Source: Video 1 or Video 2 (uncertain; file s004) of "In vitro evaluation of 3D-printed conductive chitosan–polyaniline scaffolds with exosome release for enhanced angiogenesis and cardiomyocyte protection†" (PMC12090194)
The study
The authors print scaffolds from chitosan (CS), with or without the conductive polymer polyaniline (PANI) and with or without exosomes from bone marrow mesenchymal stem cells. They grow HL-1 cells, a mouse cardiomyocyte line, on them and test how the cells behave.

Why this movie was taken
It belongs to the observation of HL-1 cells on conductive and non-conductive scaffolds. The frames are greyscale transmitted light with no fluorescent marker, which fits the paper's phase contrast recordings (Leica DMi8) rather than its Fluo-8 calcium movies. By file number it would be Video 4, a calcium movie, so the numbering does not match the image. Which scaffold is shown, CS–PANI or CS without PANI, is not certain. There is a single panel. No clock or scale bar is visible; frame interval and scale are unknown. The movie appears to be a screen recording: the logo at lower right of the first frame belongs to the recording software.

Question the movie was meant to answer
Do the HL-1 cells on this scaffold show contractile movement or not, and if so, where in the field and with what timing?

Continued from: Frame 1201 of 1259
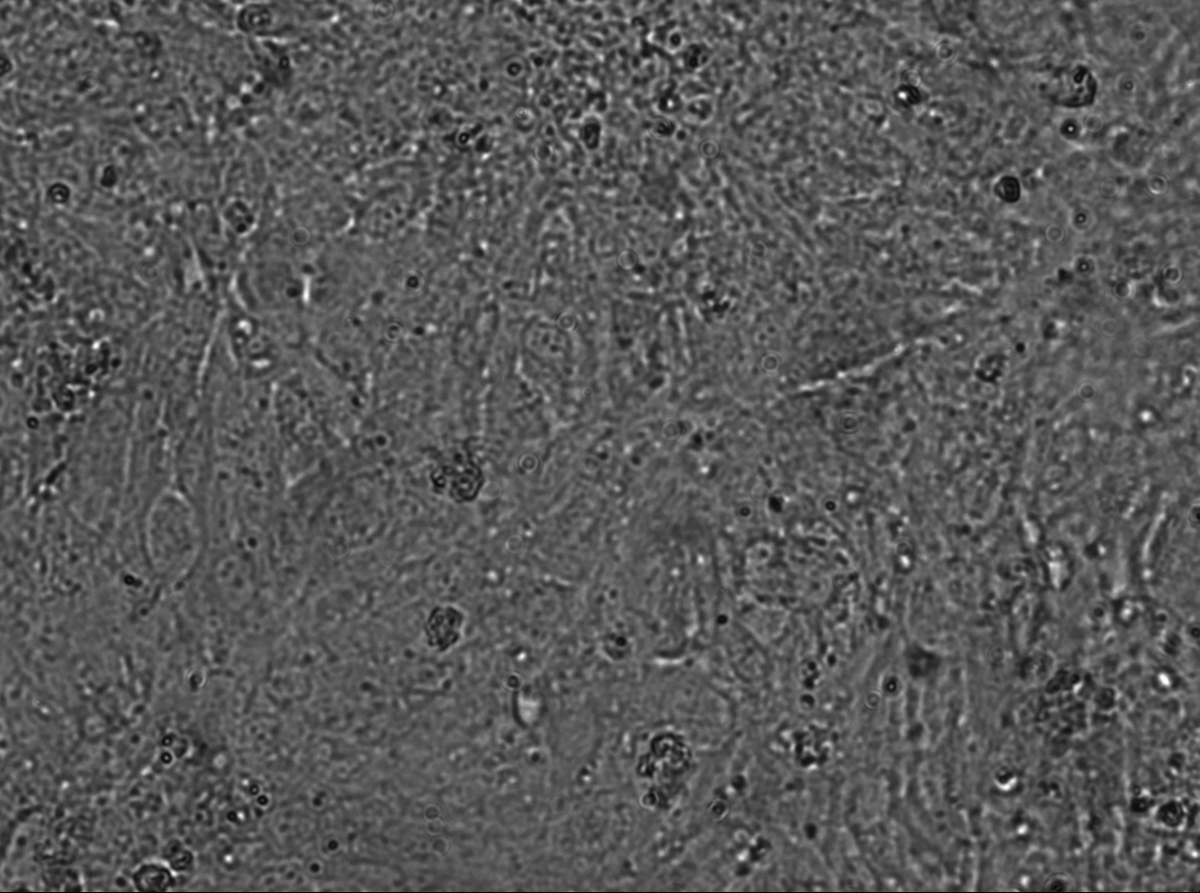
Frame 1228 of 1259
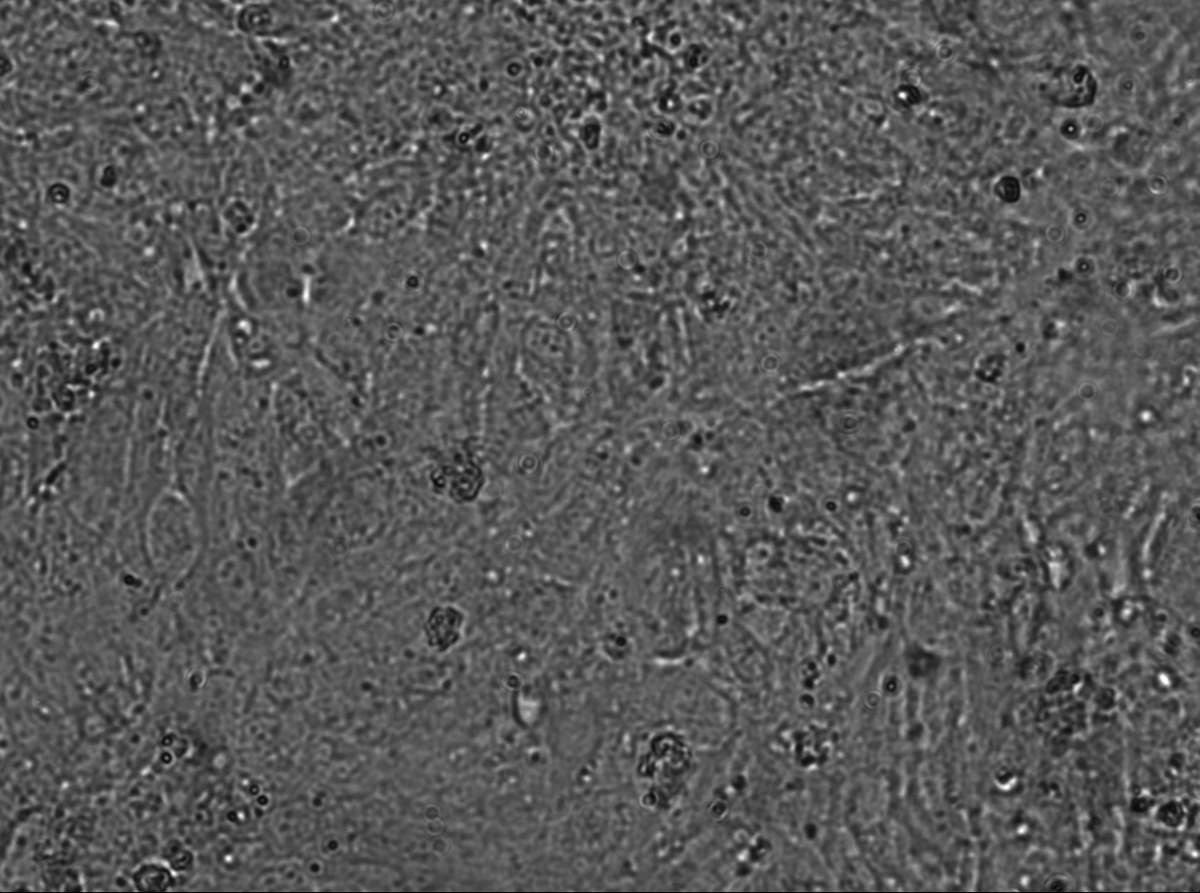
The HL-1 layer remains without visible contraction. The two compact clusters, the small angled membrane edge across the flat cells from the upper one, the spindle-shaped outline and the granules of the loose cluster keep their spacing at every moment compared, four to five frames apart. The granules also hold their arrangement within each cluster, so neither a pull from the surrounding cells nor directed vesicle movement shows.

The closely sampled quiet now spans nearly 330 frames, so with the recording almost over, the best reading is that this field does not beat in a sustained, visible way. The stillness is not a frozen recording: faint out-of-focus material keeps drifting over the layer, and granules inside the cells keep shifting slightly, so time was passing while the edges stayed still. Twitches shorter than the gaps could still escape. The cells stay spread and attached, but their stillness does not show whether they lack pacemaking or fire without effective shortening, nor whether the scaffold plays a part.

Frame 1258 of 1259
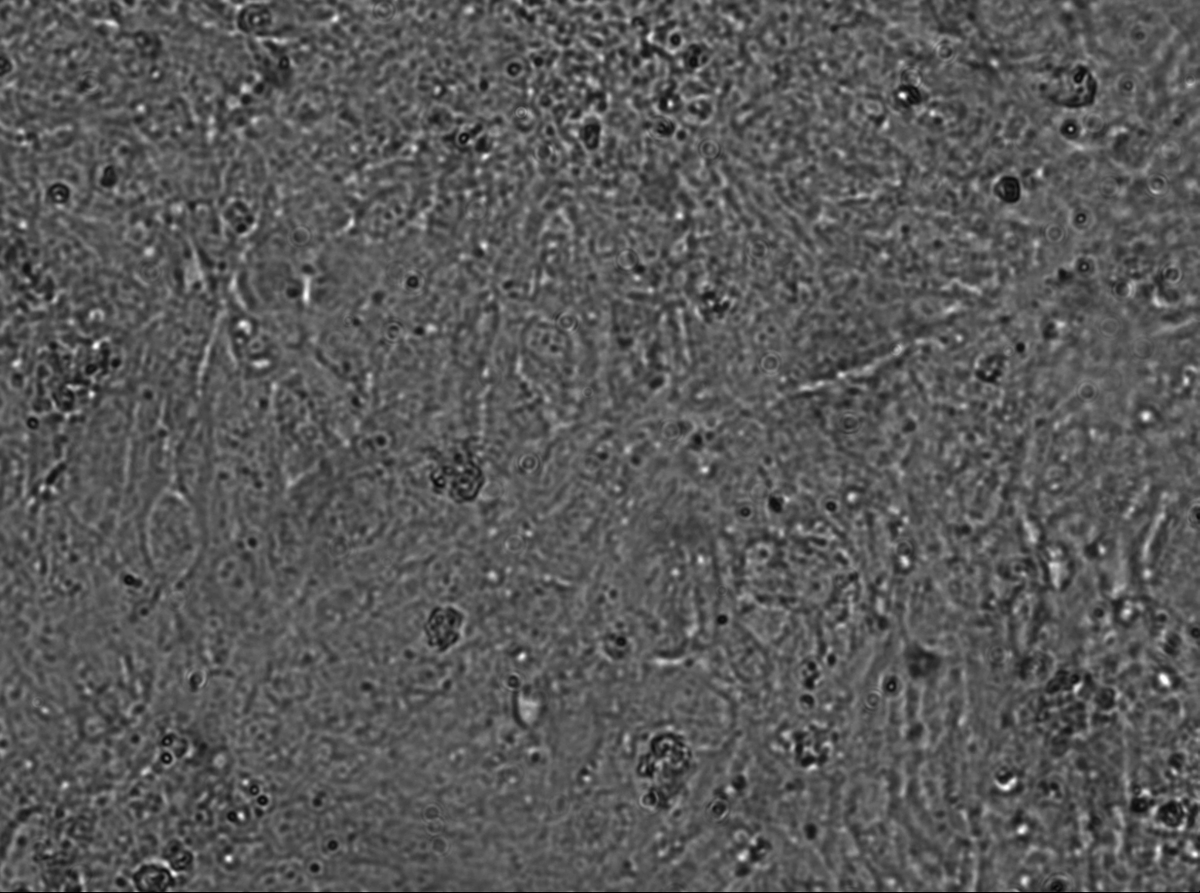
The HL-1 layer ends the recording as it began, spread, attached and without visible contraction. The two compact clusters, the small bright wedge of membrane below them with its adjoining dark granule, and the curved edge nearby keep their spacing at every moment compared, five frames apart; the spindle-shaped outline and long cell edge also stay put. Only the fine granules inside the cells go on rearranging, without moving any edge.

The closely sampled quiet now spans nearly 360 frames, so the answer for this field is that no contractile movement was detected anywhere, and there is no beat timing to report. Twitches shorter than the gaps, or pauses longer than the recording, remain possible. The cells probably either lack pacemaking or fire without enough calcium release or organised myofibrils to shorten against their attachments; a calcium or voltage recording would separate these. Whether the scaffold contributes needs the matched conductive and non-conductive fields.

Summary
HL-1 cells are atrial-derived cardiomyocytes. In beating cultures, depolarisation opens calcium channels, released calcium activates actomyosin, gap junctions recruit neighbours, and calcium reuptake permits relaxation. None of these steps is labelled here, so only their mechanical result could be seen.

At frame 1 the cells appear to form a spread, nearly continuous layer, with locally aligned processes and scattered granular clusters. From frame 1 to 1258 the spindle-shaped outline, long cell edge, parallel processes and clusters keep their spacing. At every third frame of the whole recording, no patch of cells moves against the rest by more than about a fiftieth of a granule's width. The only rhythm, a rigid shift of the whole field about every 36 frames, is equal everywhere and is vibration. Inside the cells, fine granules rearrange slowly and cumulatively, most in the vesicle-rich cell and within the spindle-shaped outline; between about frames 400 and 478 one dark granule moved a quarter of its width and stayed there. The cells neither visibly detached nor rounded up, so attachment persisted without visible beating. Absent pacemaking, weak calcium release, sparse myofibrils or force held by firm adhesion could each explain this. Crowding alone should not prevent beating, since HL-1 cultures elsewhere gain contractile activity at high density (PMC4490601).

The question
No contractile movement was detected in this field, so there is no beating site or timing to report. The paper's other transmitted-light movie (file s003) shows what was looked for: in a comparable layer, cells over up to about 40% of the field shorten together roughly every 38 of its frames, moving by more than ten times the largest local shift seen here, and each beat lasts several frames. Beats of that size and duration would have been seen here. A twitch lasting one or two frames, a much weaker one, or a pause longer than the recording could still escape. The study's fluorescent movies (s001, s002) show repeated rises in signal across the field, so HL-1 cells in this study can be excitable, but those are other fields. Unknown frame intervals prevent a rate. The movie cannot show whether polyaniline matters, because the scaffold shown here and in s003 is not identified.

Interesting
1. The granules move while the cell edges do not. Their displacement grows more slowly than free diffusion would give and has no common direction, as for vesicles confined in crowded cytoplasm; a few take larger steps. This may be passive or partly driven: in other cells vesicle mobility depends on myosin II (PMC6125338), and intracellular diffusion falls after ATP depletion (PMC7514293). Confidence is high in the movement, low in the cause. Timed imaging before and after ATP depletion, with a viability dye, would test this.

2. One cell and several clusters are rich in vesicle-like granules among flat neighbours. This could reflect stress, autophagy, lipid storage or dying cells; adherent scaffold material is also possible. Confidence is low. LC3, neutral lipid and annexin V staining, with a cell-free scaffold control, would separate these.

3. Parallel processes align locally but change direction between neighbouring patches. Substrate texture or crowding could guide this, and disordered alignment could make forces oppose one another. Confidence is moderate for the pattern, low for its effect. α-actinin and connexin 43 staining, traction microscopy and calcium imaging during pacing on both scaffolds would test it.

